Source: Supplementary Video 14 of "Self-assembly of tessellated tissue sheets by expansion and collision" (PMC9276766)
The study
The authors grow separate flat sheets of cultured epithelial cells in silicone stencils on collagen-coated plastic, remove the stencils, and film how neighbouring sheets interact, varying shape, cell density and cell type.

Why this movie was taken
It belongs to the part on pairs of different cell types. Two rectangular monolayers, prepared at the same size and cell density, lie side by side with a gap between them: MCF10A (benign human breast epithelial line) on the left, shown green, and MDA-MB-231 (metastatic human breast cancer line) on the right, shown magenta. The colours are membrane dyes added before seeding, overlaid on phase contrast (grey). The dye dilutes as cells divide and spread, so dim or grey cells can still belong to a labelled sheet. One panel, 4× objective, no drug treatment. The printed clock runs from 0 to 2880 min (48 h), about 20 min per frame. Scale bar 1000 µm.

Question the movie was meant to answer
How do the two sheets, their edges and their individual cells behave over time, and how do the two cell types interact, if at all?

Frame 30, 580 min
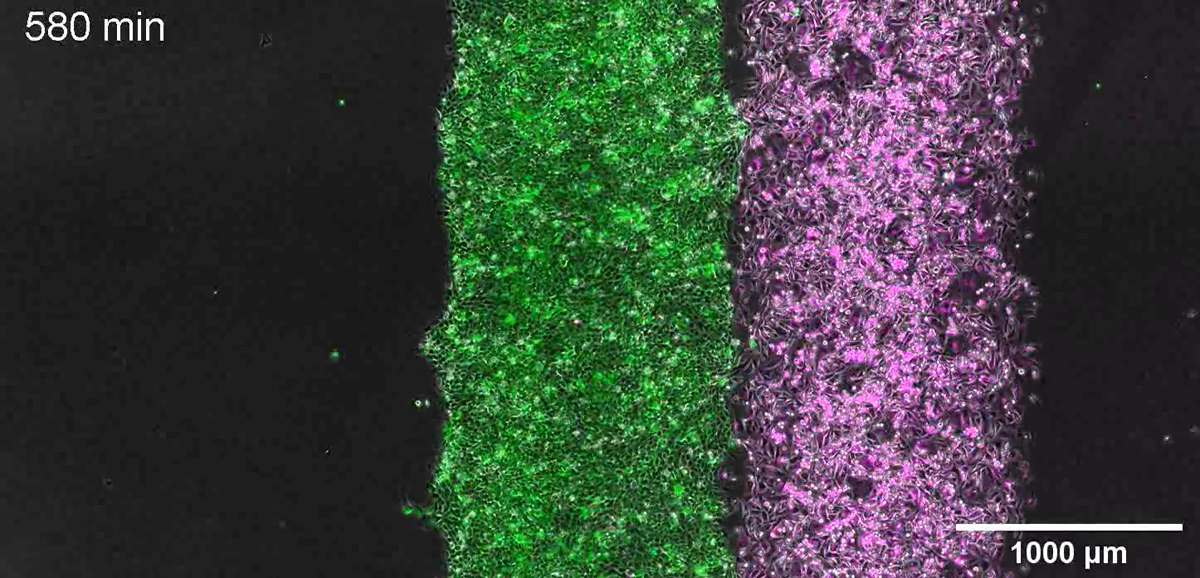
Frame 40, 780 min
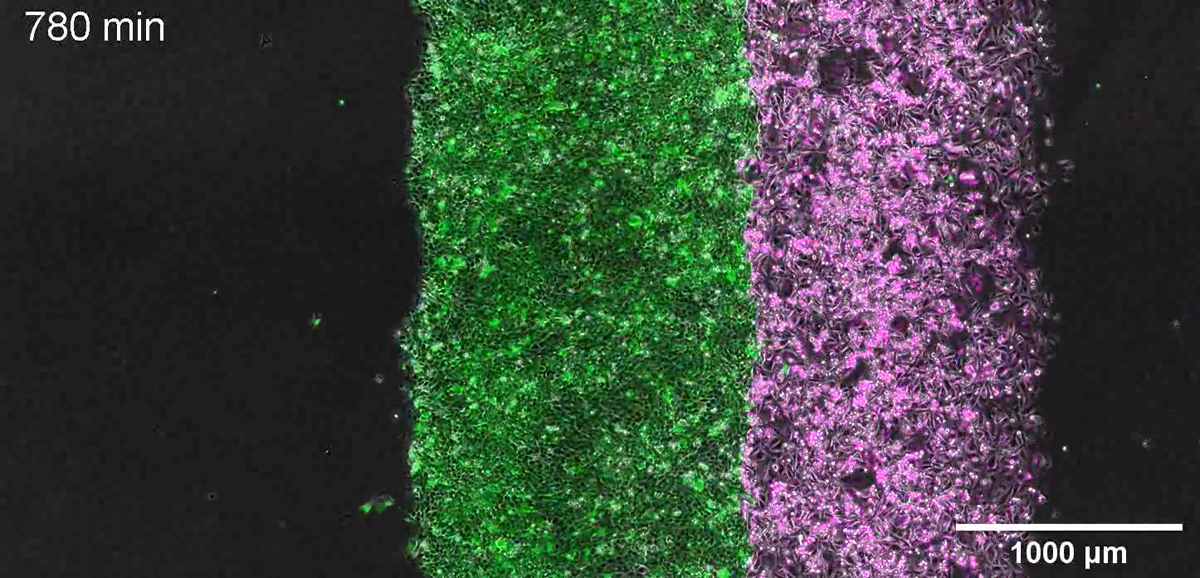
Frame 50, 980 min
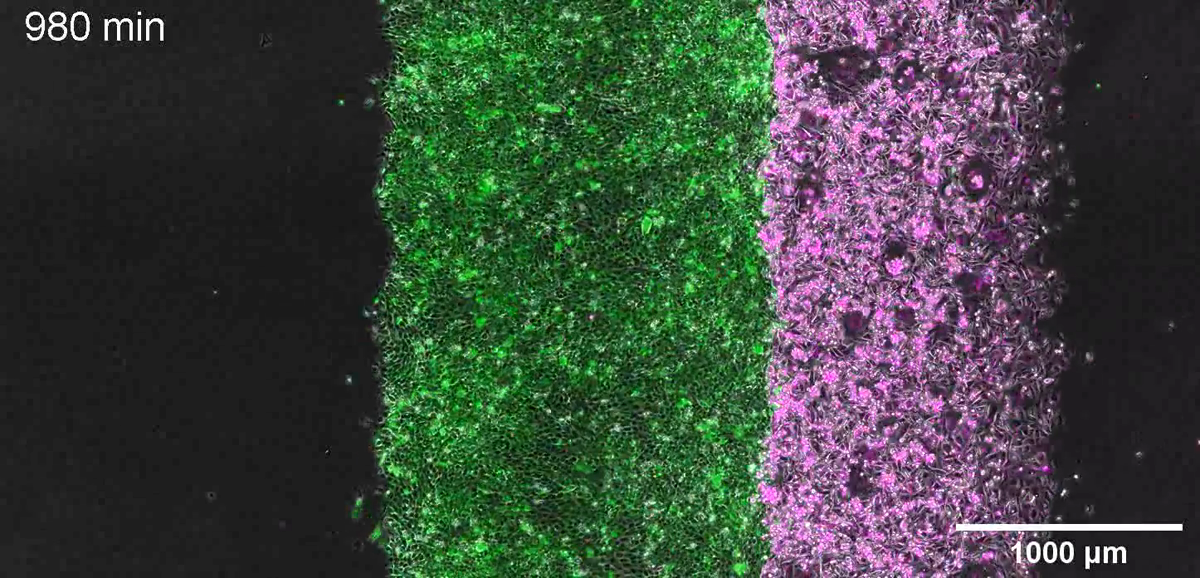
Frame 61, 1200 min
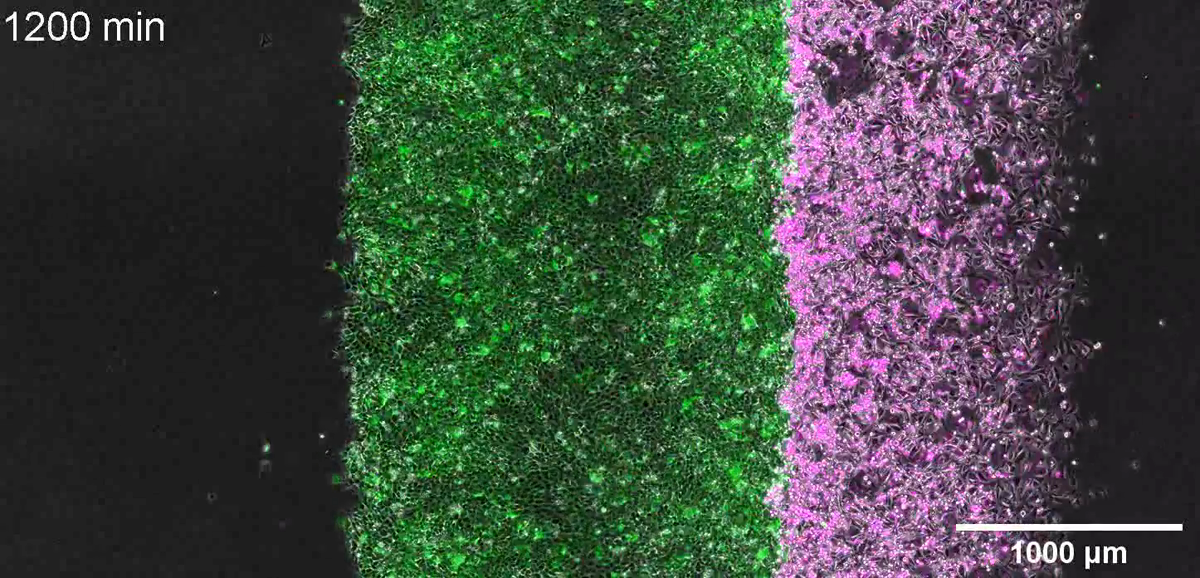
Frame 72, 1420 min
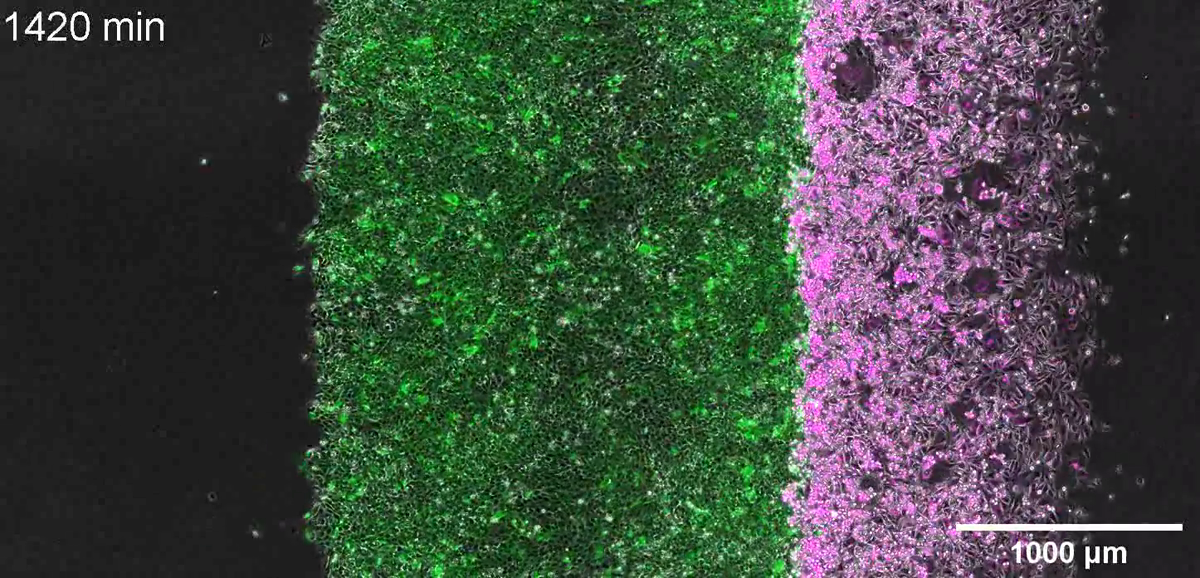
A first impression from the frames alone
Flow inside the winning sheet reverses after collision, then recovers while the border keeps advancing. Seen (from the earlier tracked notes): MCF10A cells about 500 µm behind the border follow it at about 15 µm/h, slow to about 5 by 1420 min, and many 550-1000 µm behind drift back toward the free edge at up to about 8 µm/h until about 2000 min. By 2300 min cells between the middle and the border again move toward the neighbour. The dividing point moves to about 600 µm from the border and then returns close to the strip's original midline. The border itself advances throughout, so this is not simply a retreat of the whole half-sheet. Two MCF10A sheets in the same study also reverse but stay reversed while filmed. Inference: crowding at a slowly yielding border sends a slowing or repolarisation signal inward, and it relaxes as MDA-MB-231 cells give way. An alternative is a damped, very slow mechanical oscillation of the sheet; slow velocity waves are known in other epithelia.

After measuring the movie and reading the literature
Cells behind an advancing tissue front reverse twice
In one movie, after a benign breast-cell sheet meets a cancer-cell sheet and pushes it back, cells about half a millimetre behind the moving border turn round and drift away from it for some hours, then turn again and follow it, although the border itself keeps advancing.

Stress, polarity and calibrated density could not be tested, and this pair has no replicate here. What follows is a measured flow pattern in one collision; its cause is inferred.

When the MCF10A sheet meets the MDA-MB-231 sheet at about 10 h, it does not stop. The shared border keeps moving into the cancer sheet, at 24 µm/h at first and 15-16 µm/h near the end. The inside of the winning sheet behaves differently. At 550 µm behind the border cells follow it in 9 of 9 row bands at 800-1000 min, move backward in 7 of 9 at 1480-1780 min, and follow again in 9 of 9 at 2380-2780 min. At 750 µm most bands were already moving backward, so only the recovery is new there. At 150 µm no band moves backward in these windows.

This is real motion. PIV on phase, red and dye signals agrees and empty background does not move. Among bright cells 500-700 µm back, 5 of 15 move backward at first, then 8 of 8, then 0 of 9; different cells in each window. Points carried by the mean flow turn twice if they start 400 or 500 µm back, once at 600 and never at 300.

The other movies separate the two turns. All three MCF10A sheets in Videos 13 and 15 reverse, and none recovers by 36 h and 46.7 h. Video 13's return flow was fading when filming ended. Free MCF10A edges in Video 16 and the free half of this sheet show no comparable reversal. The first turn thus goes with collision; the recovery was seen only here.

Slowing and recovery tend to come later at greater depth, but with exceptions and hours of scatter between bands. Near the border recovery is later, not earlier, and the backward flow is a patch that weakens deeper in. Relief by a yielding partner is only partly supported: deep MDA-MB-231 flow rises, but near-border flow had plateaued and the border slowed. The divide overshoots the fused pair's centroid, so a slow damped oscillation cannot be excluded from one cycle.

The source paper reports reversal for MDCK and MCF10A/MCF7 and a centre of expansion drifting to the fused centroid. Its Fig. 2e plots a smaller back-and-forth in density-mismatched MDCK. Fig. 6 gives no velocity map for this pair. I judge this a well-measured new case of known post-collision flow; recovery behind a moving border was not found in the papers searched.

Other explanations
1. Slow damped mechanical oscillation or pulse of the sheet (about 30%). For: forward, back, forward; a localised return patch; the divide overshoots the fused centroid. Against: one cycle only, so no period; the free half shows no matching swing; no second swing in Video 15 to 46.7 h.
2. Contact-inhibition-like repolarisation relayed inward (about 12%). For: the paper likens the MCF10A/MCF7 reversal to it. Against: here 0 of 9 bands reverse at 150 µm, and the divide moves from the interior toward the border. Polarity was not measured.
3. MCF10A crawling under MDA-MB-231 opens space and draws the inner cells late (about 5%). For: the paper reports crawling underneath. Against: not resolvable here, border speed does not rise.
4. Artefact: drift, focus, dye fading, medium change (under 3%). Against: background about 0, channels agree, background brightness steady, opposite half unaffected.

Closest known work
Nearest and only paper opened: PMC9276766 (source). Same: assay, cell lines, velocity reversal after collision (MDCK, MCF10A/MCF7), and a back-and-forth centre of expansion plotted for density-mismatched MDCK. What is left as new: velocity in the MCF10A/MDA-MB-231 pair, where the interior reverses and recovers while the border cells never reverse. Its citation (ref. 33) of deformation and traction waves long after collision at tissue boundaries may be closer still; that paper was not found or opened.
PMC7498264 (free MDCK expansion; opening only): internal migration patterns, no collision.
PMC4109844 (waves of directionality; opening only): collective migration, not a two-tissue collision as far as read.
PMC6589087 (heterotypic contact inhibition; opening only): cell-scale repulsion.

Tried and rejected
Stage drift, display and dye effects: rejected. Reversal only in the moving border frame: rejected for mean-flow points starting 400 and 500 µm back. Ordinary free-edge ageing: not supported by the free half or Video 16. A wave speed: dropped, band timings scatter. Texture proxy for density: too noisy and uncalibrated to decide. The paper's |v|<3 rule put the centre inside MDA-MB-231 before 1200 min and at 2412 µm at 1560 min; those values were not used. The 'circle rows' figures of a check follow the far edge of the MCF7 disc and were not used. A check returned nothing and was redone in checks. Searches found nothing closer.

